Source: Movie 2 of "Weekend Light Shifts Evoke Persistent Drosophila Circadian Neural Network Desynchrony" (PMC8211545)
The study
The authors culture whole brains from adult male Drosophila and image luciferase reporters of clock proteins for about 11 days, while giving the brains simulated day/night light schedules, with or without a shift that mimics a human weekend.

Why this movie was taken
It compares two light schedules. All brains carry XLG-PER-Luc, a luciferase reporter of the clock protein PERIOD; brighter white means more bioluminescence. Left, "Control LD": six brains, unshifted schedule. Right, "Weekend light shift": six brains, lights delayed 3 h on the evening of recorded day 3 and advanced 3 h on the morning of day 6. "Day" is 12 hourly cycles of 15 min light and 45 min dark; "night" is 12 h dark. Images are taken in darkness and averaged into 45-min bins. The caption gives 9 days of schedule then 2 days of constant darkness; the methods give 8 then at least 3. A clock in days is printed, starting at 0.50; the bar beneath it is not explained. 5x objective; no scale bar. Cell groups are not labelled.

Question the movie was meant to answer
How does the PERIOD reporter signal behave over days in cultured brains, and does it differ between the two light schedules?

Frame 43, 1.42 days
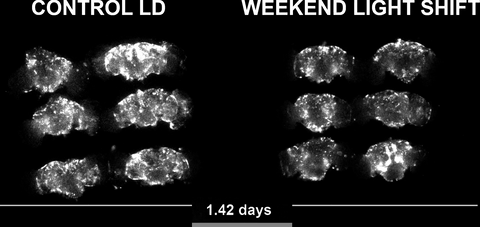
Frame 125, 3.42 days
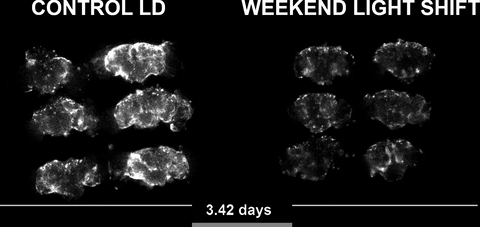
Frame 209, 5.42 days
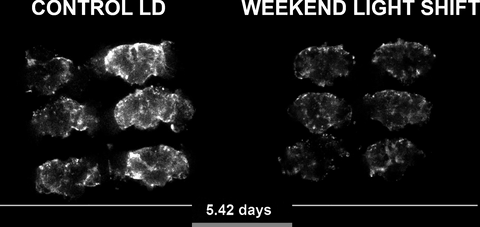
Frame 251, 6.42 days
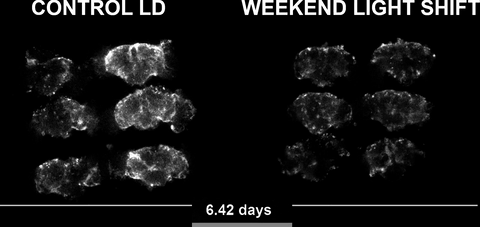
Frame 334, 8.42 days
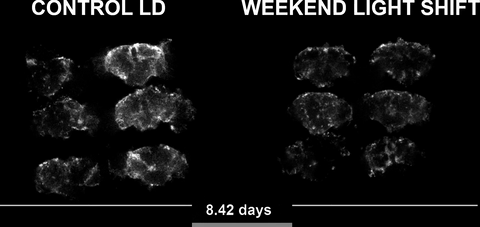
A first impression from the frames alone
Shift-group lows rejoin the controls, apparently before the corrective light advance, while their highs stay late. Measured in the notes: the shift-brain lows lag the controls by about 3 h (3.94 vs 3.81 days), then about 1.5 h (4.88-4.94 vs 4.81-4.87), then not at all (5.81 vs 5.81-5.87). The highs stay about 5.5 h late in both weekend cycles (4.56 vs 4.33, 5.56 vs 5.33). If the printed clock numbers the days, the delay begins at 3.5 and the advance at 6.0, so the lows realign in darkness before the advance. Note 7's explanation by the advance then fails. Inference: the high follows delayed dusk while the timing of the low drifts back, as if rise and fall were set by different processes or cell groups. If recorded day 3 instead ends at clock 2.5, the advance falls at 5.0 and can explain the realigned low. The shift group's late low at about 3.0-3.2 (controls 2.87) would then be the first effect of the delay. Either reading changes part of the account in the notes.

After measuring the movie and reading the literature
Brains follow the weekend light shift, then realign
All six brains given a 3-hour "weekend" light delay ran about 2 to 4 hours late at five highs and lows in a row, then matched the controls at the next low, which the paper's own Figure 7C places after the lights were put back.

No light log is available for these dishes, so where the lights changed on the movie clock is inferred, and my simulation could not settle it. With that said, the low timings the first reader saw hold up; the claim that lows realign before the lights are advanced does not.

I read every printed time and measured each brain. After removing the slow decline, the shift brains match controls at the low near 2.85. At the next five extremes all six are later than all six controls: by 2.8 h (high), 3.1 h (low), 3.8 h (high), 2.3 h (low) and 3.1 h (high). At the low near 5.84 the lag is 0.3 h, with one of six later than every control, and at the next high 0.5 h. This holds for four detrending windows. The reported 5.5 h lag of the highs shrinks to about 3-4 h, although undetrended maxima still lag by 4.3-4.9 h.

The simplest account is one waveform pushed back about 3 h and then restored. A simulated step gives a similar series, but it does so with the lights changing at 2.875/5.50 or at 3.5/6.0 (errors 0.84 and 0.76 h). It shows that a single shift suffices, not when it came.

The timing rests on two other points. Figure 7C marks the lights, and its nearly aligned Monday trough comes after the advance, with weekend peaks and troughs both late; Figure 9 agrees by cell group. In the undetrended movie, all six controls are already falling at stamp 3.417 and none of the shift brains is, which is too early for a delay at 3.5. The movie matches Figure 7C to about 0.1 day if its first bin is Wednesday lights-on. The literal clock, with the advance at 5.0, also places the advance before the low, though a prompt step there fits worst.

Some results point the other way. In the second weekend cycle the high lags 1.2-1.8 h more than the next low in every window, before the inferred advance. That is about one bin, so separate control of rise and fall is unproven rather than excluded. Shift brains later lead by 0.7 h, so recovery at 5.84 may be incomplete, and Figure 10B shows neuron groups taking until Tuesday or Wednesday. Unshifted groups in Movie 3 differ steadily by up to 1.4 h.

Verdict: a real, ordinary response in one group of six brains, already plotted in the source paper. Cause and cell groups are untested here.

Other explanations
(A) Finding's main reading: delay 3.5, advance 6.0, lows realign in darkness before the advance. About 5%. For: its simulated step fits as well overall (RMSE 0.76 h). Against: at the undetrended step to 3.417, 6/6 controls are falling and 0/6 shift brains are (p=0.002), and groups differ at 3.00-3.17 (p=0.028, 0.004, 0.004), before a 3.5 delay; steps at 3.25 and 3.33 do not differ and faster decline of shift brains may contribute to 3.00-3.17. Fig. 7C puts the recovering trough after the advance.

(B) Finding's fallback: delay 2.5, advance 5.0. About 15-20% as the literal stamp meaning (Movie 3 starts at 0.042 with hourly bins; Methods exclude the first 12 h). Also removes the puzzle. Against: a prompt step fits worst (RMSE 1.6-2.0 h), there is no lag at low 2.85, and controls would peak near ZT9 against the text's 'just before lights on'.

(C) Highs and lows set by different processes or cell groups. About 8%. For: the high at 4.4 lags 1.2-1.8 h more than the next low in all four windows; raw extremes differ more. Against: the gap is at bin size, highs and lows both return within one cycle, and the first weekend pair is equal (2.8, 3.1 h). Whole-brain light cannot separate cell groups.

(D) Dish or display artefact for the whole lag: about 5%. The unshifted null reaches 1.4 h but is steady; Fig. 7C shows the same step in selected cells.

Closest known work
PMC8211545 (source, opened) is nearest: same experiment; Fig. 7C plots the same lag and return in selected clock neurons rather than whole-brain light. Nothing is left as new except a 1-2 h high-versus-low difference at bin size, also roughly visible there. PMC10237294 (opened): same 3-h protocol in living flies; sleep, memory, temperature preference, no PER imaging. PMC7382950 (opened): PER-luciferase in cultured fly brains, no light shift. PMC7509681 (title and abstract only): light pulses and morning/evening behaviour. The 2015 and 2016 light-pulse studies cited in the source were not found in the search and not opened.

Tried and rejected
Simulated 3-h steps with three light timings: shows one step suffices, cannot choose between Fig. 7 timing and 3.5/6.0, so dropped as evidence on timing. Undetrended maxima as phase marks: still 4.3-4.9 h late, reported but judged biased by decline and coarse bins. Detrending windows 18-48 h: same result. Uniform 14-bin clock: same sequence. Cross-correlation: about 3 h from 3.5 to 5.0, 0 by 6.25. Null between unshifted groups.

